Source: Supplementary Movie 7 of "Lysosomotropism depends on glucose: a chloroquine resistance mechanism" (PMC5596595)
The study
The authors culture 4T1 metastatic breast cancer cells and test how the lysosome-targeting drug chloroquine (CQ, 25 µM), alone or combined with other stresses such as nutrient withdrawal, affects their survival.

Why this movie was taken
It belongs to a set of eight live-cell movies, apparently covering four media (full nutrient; no serum; no serum or glucose; no serum or amino acids), each with or without CQ. The condition in this file is not labelled; from the numbering it is probably either no serum and no glucose with CQ, or no serum and no amino acids without CQ. This is unsure. Greyscale images without fluorescent markers, one field, taken hourly in an Incucyte Zoom at 37 °C and 5% CO2. The printed clock runs from day 0, 0:00 to day 1, 23:00. Treatment lasts about 24 h, then full-nutrient, drug-free medium is put back for about 24 h. Scale bar 300 µm.

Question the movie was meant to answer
How do cell shape, attachment and the area covered by cells change during the treatment and after the medium is replaced?

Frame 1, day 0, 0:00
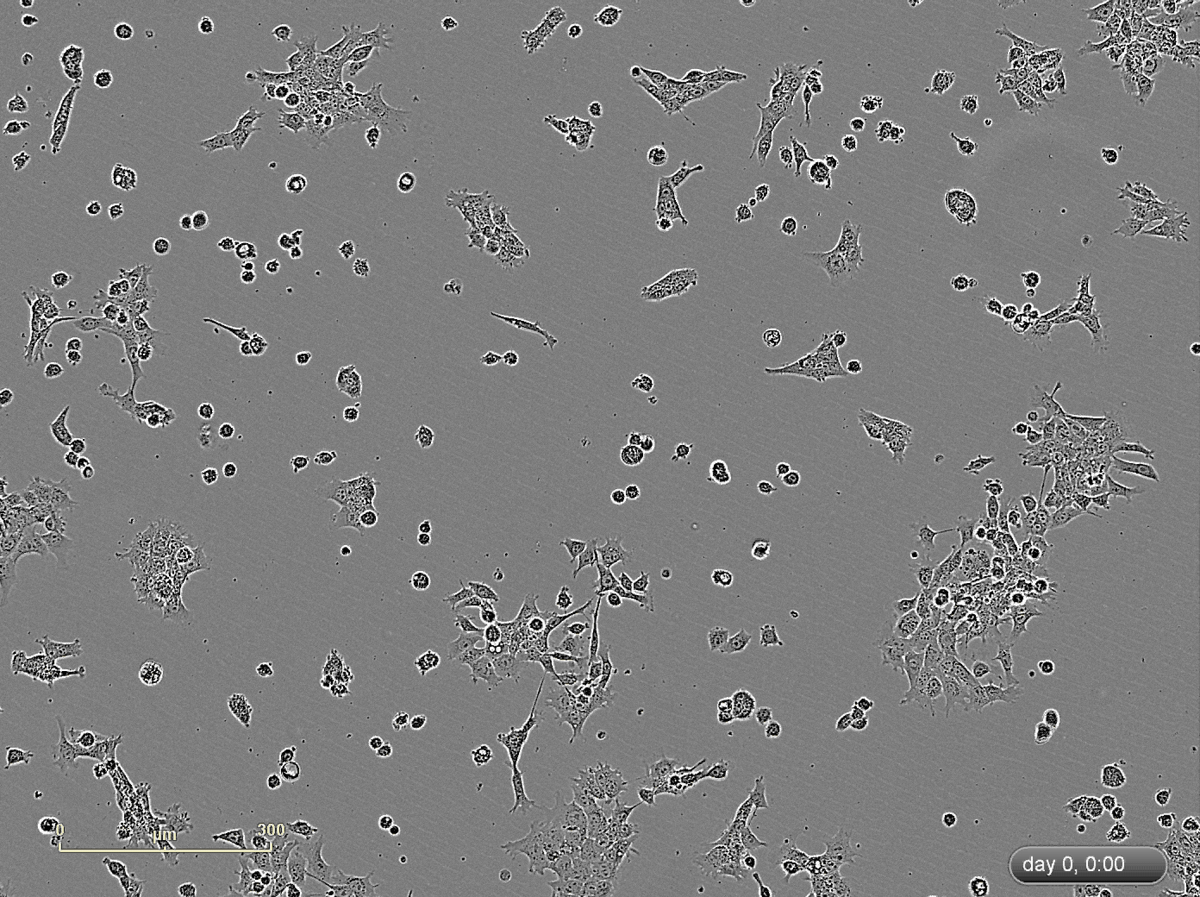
These are 4T1 mouse mammary carcinoma cells, epithelial-derived and metastatic, growing on plastic. A healthy cell grips the substrate through integrin adhesions, spreads by actin protrusion and holds neighbours through cadherin junctions, so colonies grow as cohesive islands. All of this costs ATP and biosynthetic precursors. When serum, glucose or amino acids run short, cells normally lower mTORC1 signalling and recycle their own contents through autophagy, which ends in the acidic lysosome. Chloroquine accumulates there and blocks that last step. The experiment asks whether cells stay attached under such stress, and whether survivors can respread once full medium returns; which stress this file shows is uncertain.

At time zero the population is sparse and mixed. Many cells lie flat in islands with spiky, protrusive margins and a few long processes bridging neighbours, so adhesion and cytoskeletal tension are working there. Many others are single, compact and phase-bright, meaning weakly spread. They may be recently seeded, entering mitosis, loosened by the medium change or already dying; one frame cannot separate these. Some clusters are contracted and granular, and a few round cells look vesiculated, but with no earlier frame I cannot attribute that to treatment. Bare substrate leaves ample room for spreading, so crowding should not limit it.

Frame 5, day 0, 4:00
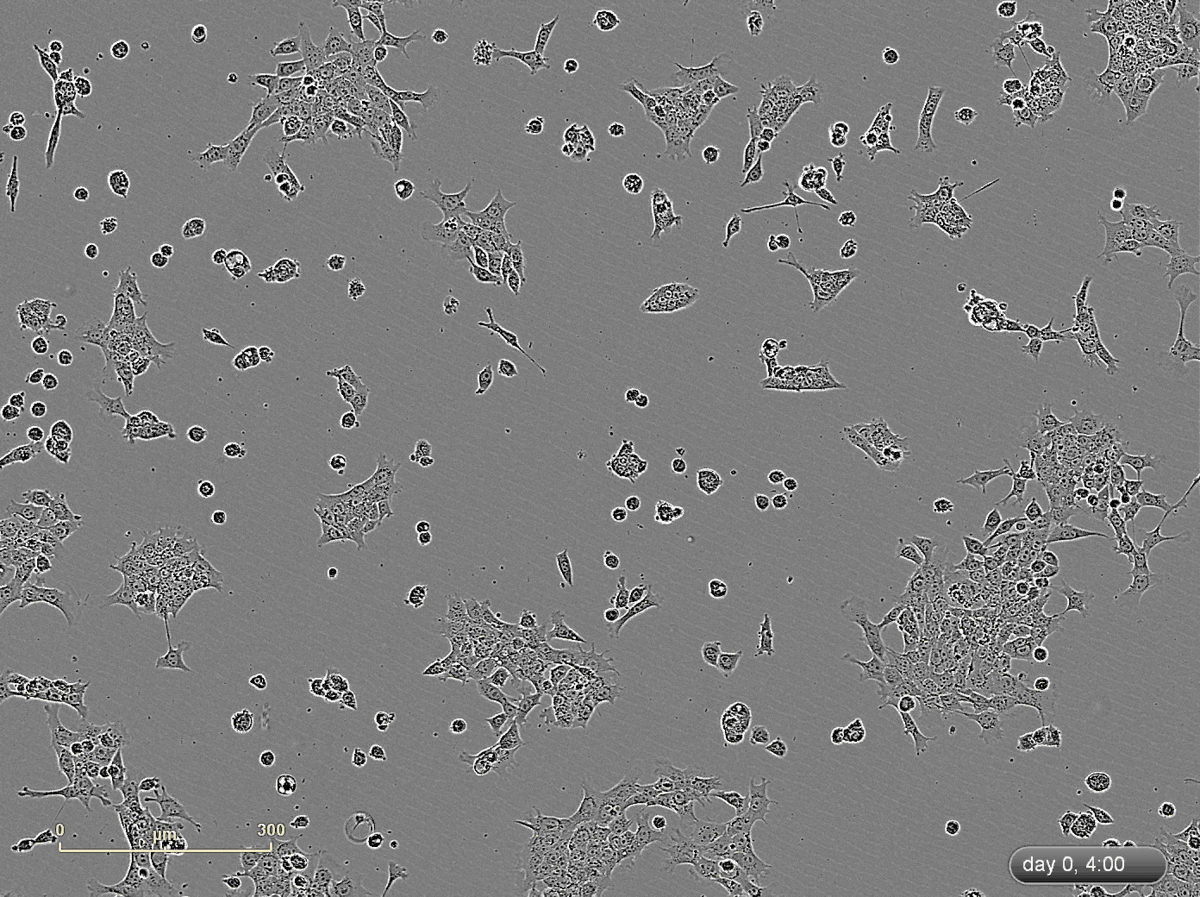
Four hours in, the attached cells can still power adhesion and motility, so the stress has not yet shut down their cytoskeleton; cell cover rises from about 27% to 32% of the field. The islands rearrange rather than collapse: the large colony closes internal gaps into a more continuous sheet with fewer bright cells on it, and the lower central island draws in its long bridging process, consistent with actomyosin tension pulling along cell junctions. Margins still send out spiky protrusions. A compact, vesiculated cluster puts out arms within about two hours and is a spread, spiky group by hour four, so that appearance at time zero did not by itself mean dying. Attachment can also fail: a cell tethered to a small cluster by a thin process stretches out, and by hour four the tether is gone and a rounded cell lies nearby, probably the same one.

The number of isolated round singles and pairs hardly changes, so the early gain in area comes from cells already in islands and small groups; the round ones are probably poorly attached or failing. Internal reserves may be sustaining the islands; nothing here identifies the medium.

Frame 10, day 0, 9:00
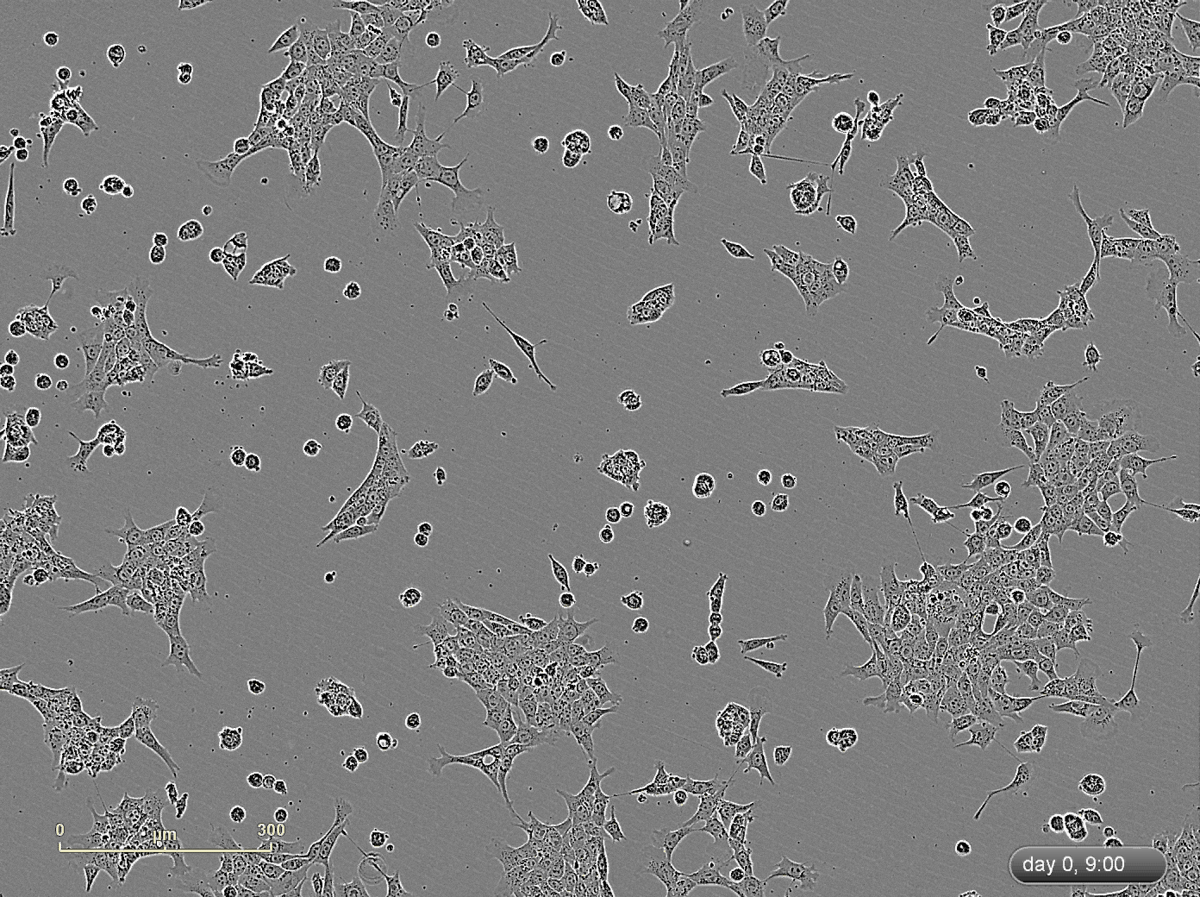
Nine hours in, the attached cells still have enough energy for both motility and junction remodelling, and the islands are elongating and linking up rather than retracting, so cell cover climbs further, to about 37% of the field. A compact island left of centre stretches into a crescent, a shape that fits protrusion at its ends and junctional tension along its length. Near the upper edge an island lengthens until it meets a small cluster below, and at the right neighbouring groups join into a chain. The bottom colony does the opposite, opening from a sheet into strands.

Detachment from neighbours can be reversed: the cell tethered to a left-hand island loses its process within an hour, crawls as a spindle, then rejoins by about 8:00. Broken contact is therefore not in itself failing adhesion.

Isolated round cells fall from roughly 44 to 29, so some have spread, joined islands or left the field, though others still do not spread; I see no wave of new rounding. Residual nutrients, mitochondrial oxidation or autophagy may be buffering the islands; these images cannot tell which, nor identify the medium.

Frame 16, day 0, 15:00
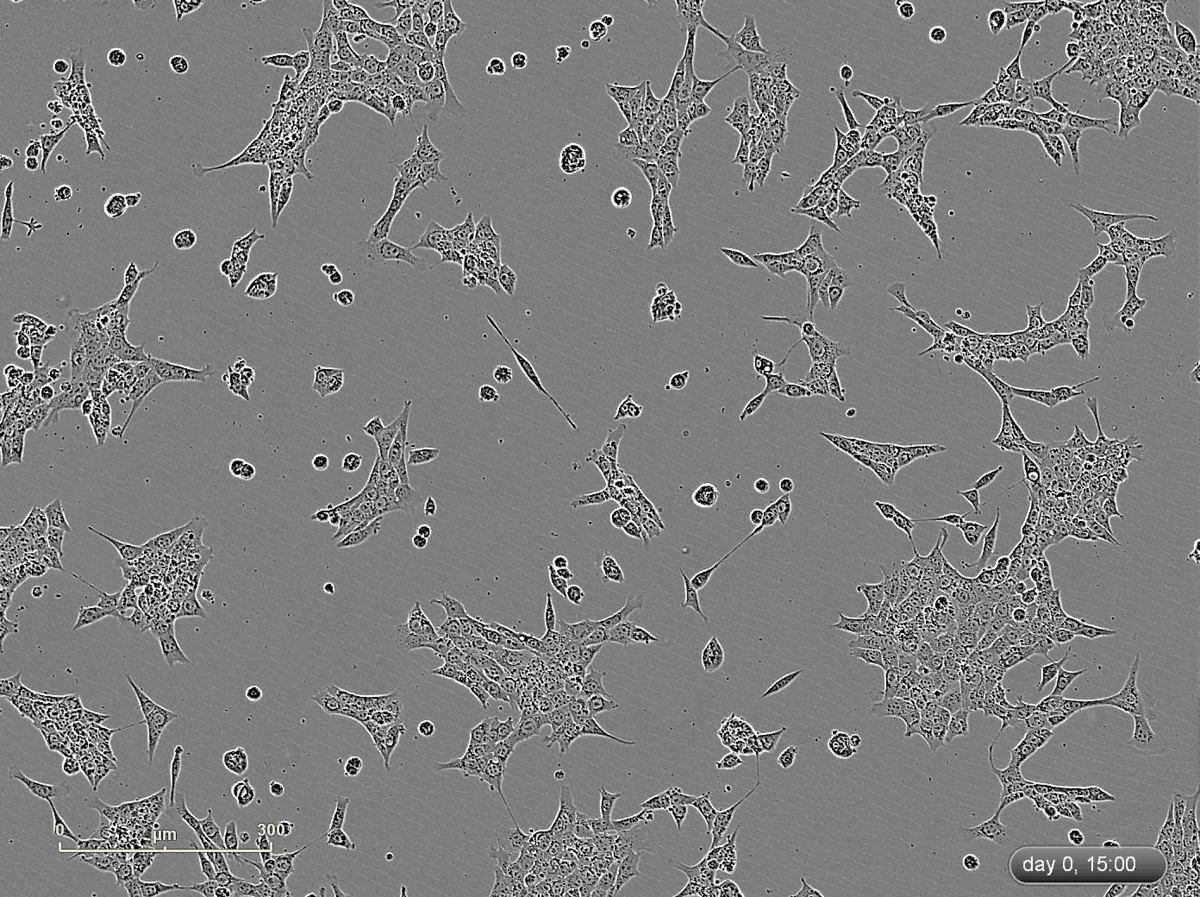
Fifteen hours in, the attached cells still drive protrusion and contraction, and tissue-like connections are being remade rather than lost. Cell cover levels off at about 38% of the field around 14:00, so outward spreading no longer outpaces contraction. The right lobe of the upper-left colony already touches the island below it by about 10:00; its neck to the parent colony thins to a thread at 14:00 and parts by 15:00, probably because traction exceeds the strength of the junctions behind it. At the right, the arc-shaped chain joins the large colony through elongated cells, and the upper-right islands merge.

Compact clusters are also gaining adhesion: one near the centre, one at lower left and one at lower right each open into spread, spiky groups. Another at far left withdraws its processes, balls up by about 10:00, then merges with the neighbouring island by 13:00–14:00. This narrows my earlier view of round cells as probably failing: clusters can recover, while some isolated singles still do not spread.

The right-hand colony looks tighter, with fewer broad, thin margins, possibly early contraction. There is still no mass detachment, so energy supply remains sufficient, whatever its source.

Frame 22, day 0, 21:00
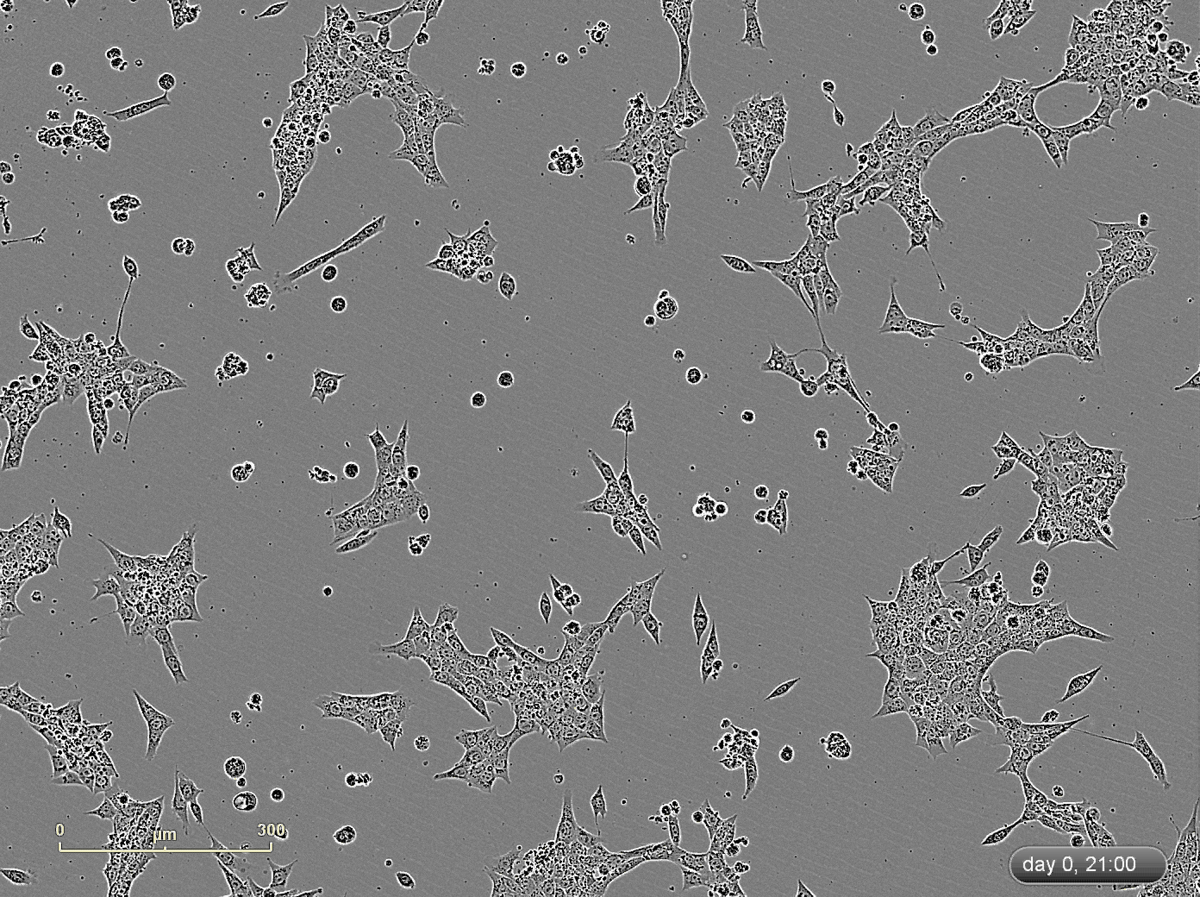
The balance is shifting from remodelling toward contraction and local cell failure: cell cover falls from about 38% to 33% of the field, although most islands stay attached. The left-hand colony draws in, losing much of its thin, smooth margin and gaining granular, phase-bright bodies. At far upper left, a small spread island holds its processes until about 20:00, then balls up within an hour. The upper-left colony's pointed left arm narrows, breaks and withdraws by 20:00, leaving the lobe studded with round bodies. Several loose clusters also become knobbly. This suggests failing adhesion with blebbing, possibly early apoptosis, as reserves or lysosomal recycling run short; without a death marker that is a guess.

Motility persists. The lobe I described as parting from its parent reconnects by 16:00, so that break was temporary; its lower end thins to a narrow neck at 18:00–19:00 and separates as a spindle at about 20:00. At the right, the arc loses its link to the colony below by about 17:00, and that colony's upper and lower parts separate by 21:00. The stress is therefore uneven, with contracting cells beside active crawlers.

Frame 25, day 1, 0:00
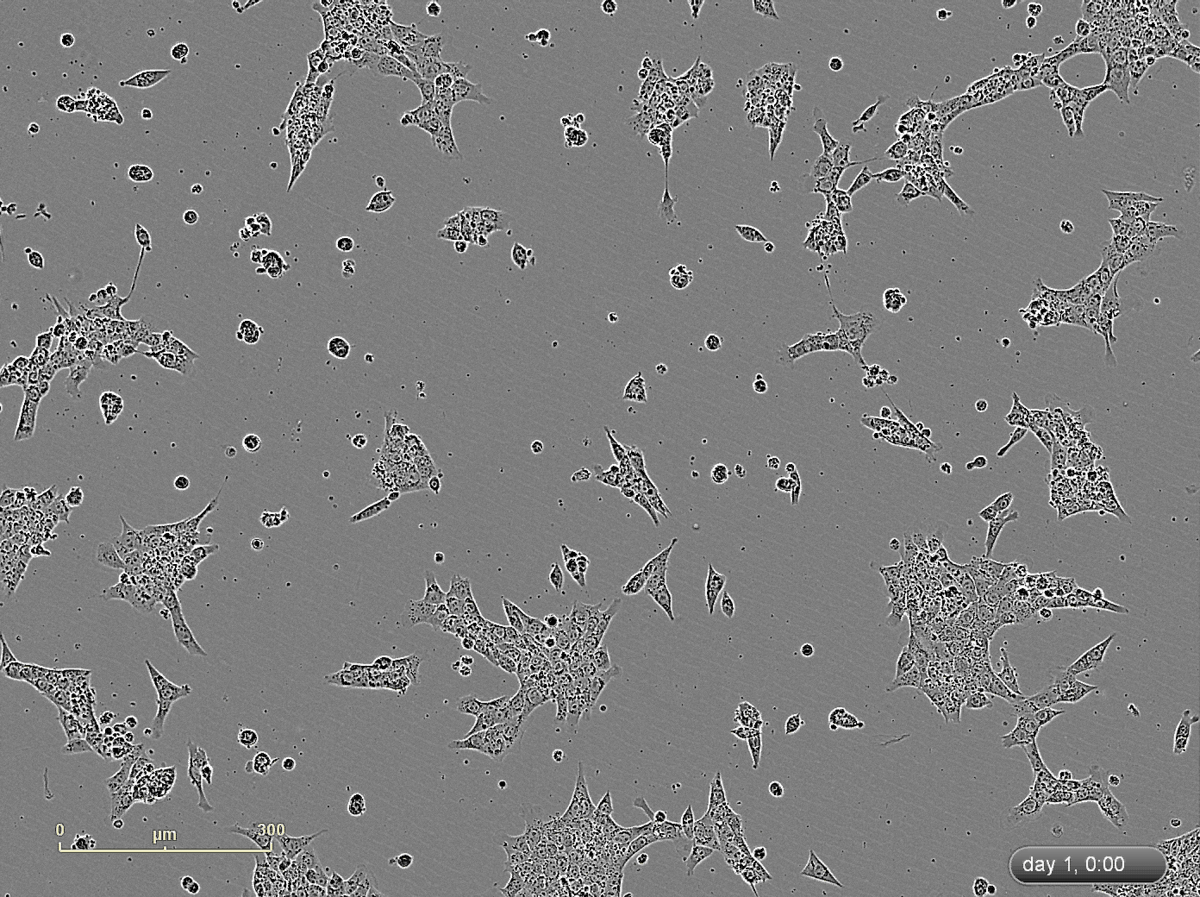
Adhesion keeps failing in small groups up to 23:00, while large islands hold. A spread triangular group left of the right-hand arc balls up between 22:00 and 23:00, and a small star-shaped group at centre-left draws in more gradually. Small groups probably have less adhesive area and fewer junctions to resist contraction.

The next hour is more abrupt. The strip at lower left breaks, its lower part shrinking into a knobbly mass; the upper-central island loses its upward strand, and the thread joining a crescent to the cluster below disappears. Cell cover drops from about 33% to 30%. The field also jumps by about 45 µm, and the other three wells in this set jump by nearly the same amount in the same hour, so the plate was handled and the medium was very probably exchanged between 23:00 and 0:00. Flow may have broken weak attachments and carried off loose bodies.

The largest right-hand colony survives, with fewer bodies along its upper edge and a thin, frilled margin there. The crescent carries a broad, flat fan. These may be early lamellipodia fuelled by restored nutrients, but one frame cannot establish recovery, and neighbouring islands still look granular.

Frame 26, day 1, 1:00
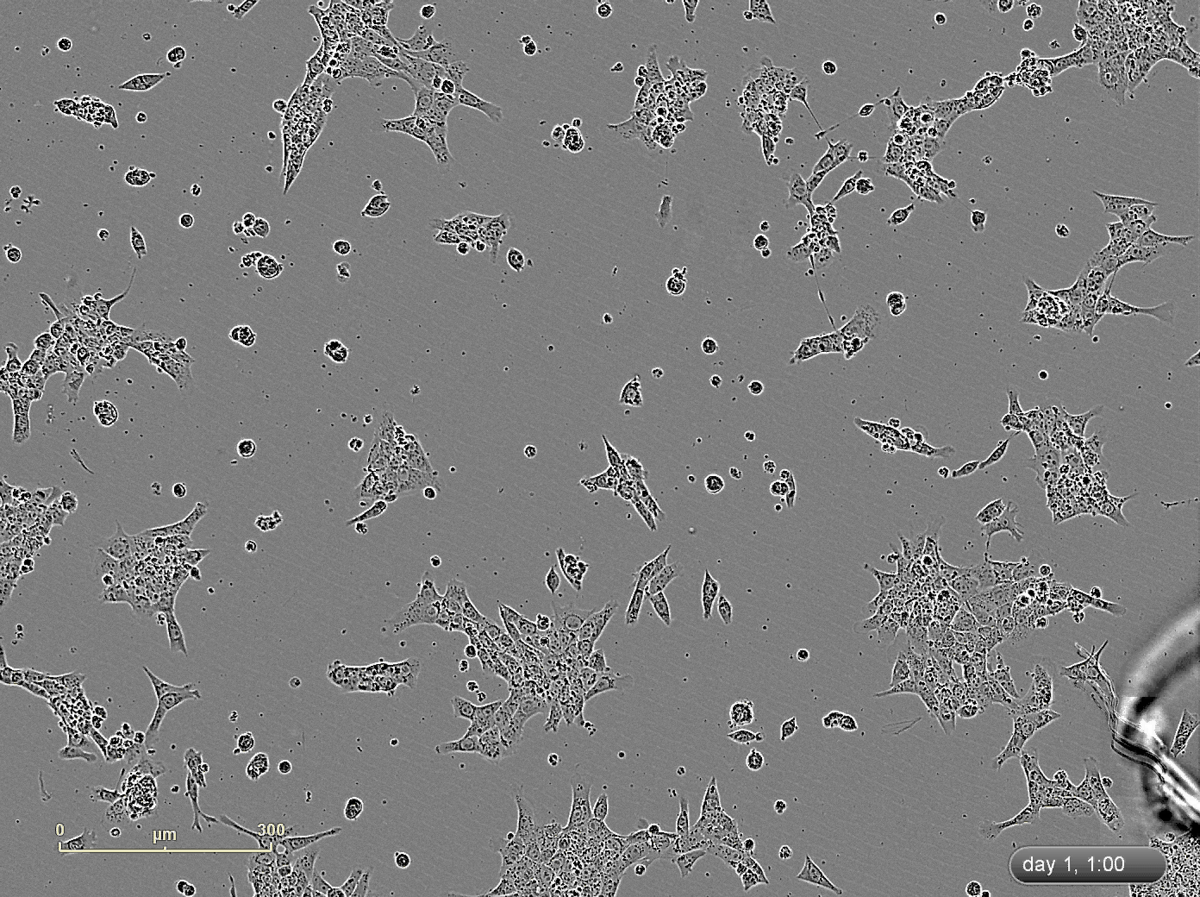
Many attached cells are now extending rather than contracting, an early sign that adhesion and actin assembly are recovering. The largest right-hand colony pushes out new spikes and thin veils along its left and upper margins, and more of its cells look flat, with visible nuclei. The island above it regains pointed protrusions, and a compact cell beside it appears to flatten into a spindle. Serum growth factors and nutrients could do this within an hour or two, through PI3K and Rac-driven actin assembly, long before proliferation adds area.

Thin links still break. The upper-central island loses its downward tail, leaving an elongated cell behind, and a left-hand island releases its outlying cell as a spindle. The upper-right loop closes or retracts. Contraction or fluid flow could explain these.

A probable air bubble at lower right fits the recent liquid handling before 0:00; it distorts or hides nearby cells. Many round singles remain unspread.

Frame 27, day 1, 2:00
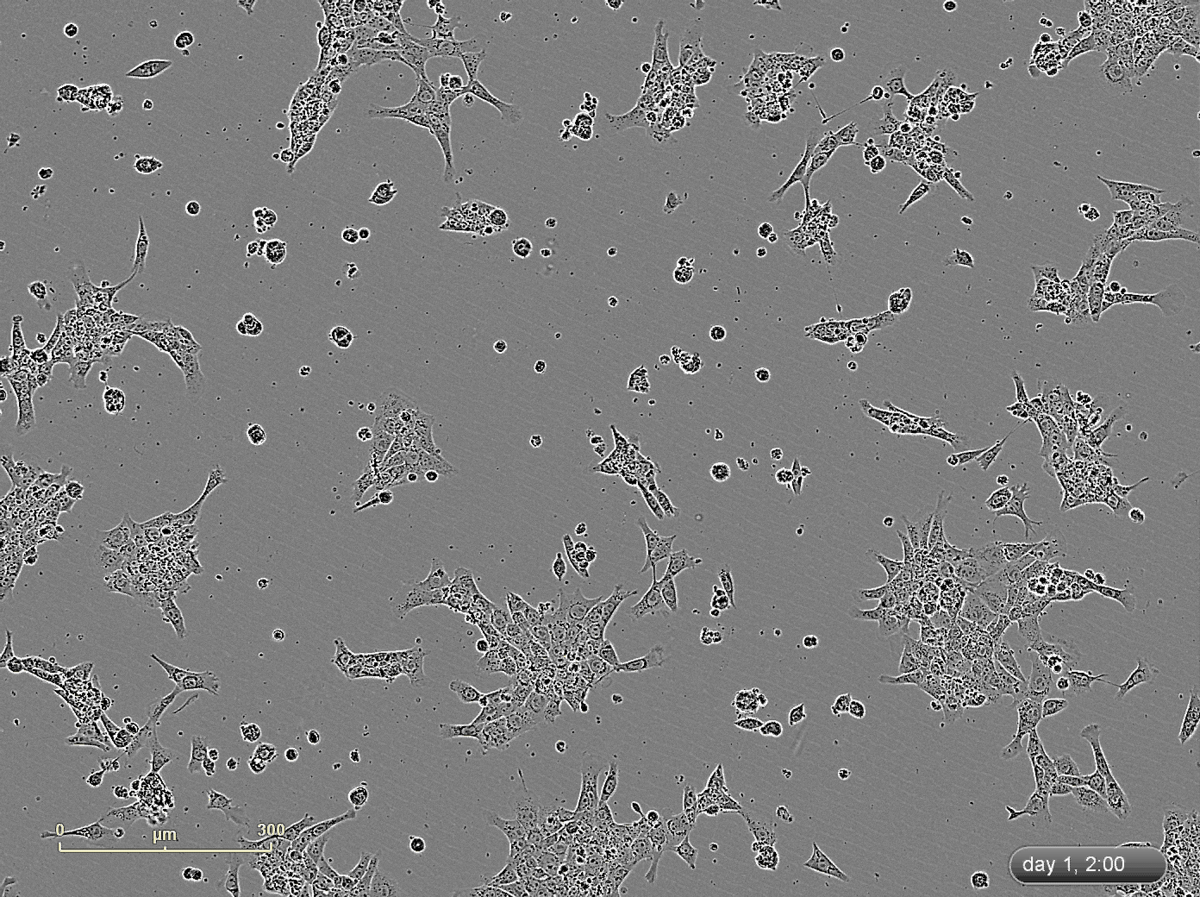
The larger islands continue respreading, so the restart of protrusion suggested an hour ago now looks sustained, consistent with restored growth-factor signalling driving actin assembly and new adhesions. The largest right-hand colony lengthens its spikes along the left and upper-left margins, while more cells inside it lie flat with visible nuclei. The upper-left colony's right lobe draws out into a star with a long downward process, and near the centre a few spindles regroup as a spread, branching cluster. The spindle released by the left-hand island touches its process again, so that separation was brief.

Recovery is uneven. The chain bridging the upper-right colony and its neighbour breaks, leaving a compact stump, and a small flat island below that neighbour loses its fan and narrows into a granular strip with a rounded cell at one end. Contraction probably still exceeds adhesion there. The bubble has cleared, and cells beside it remain attached. Dense granular patches and round singles persist, perhaps cells damaged beyond quick rescue.

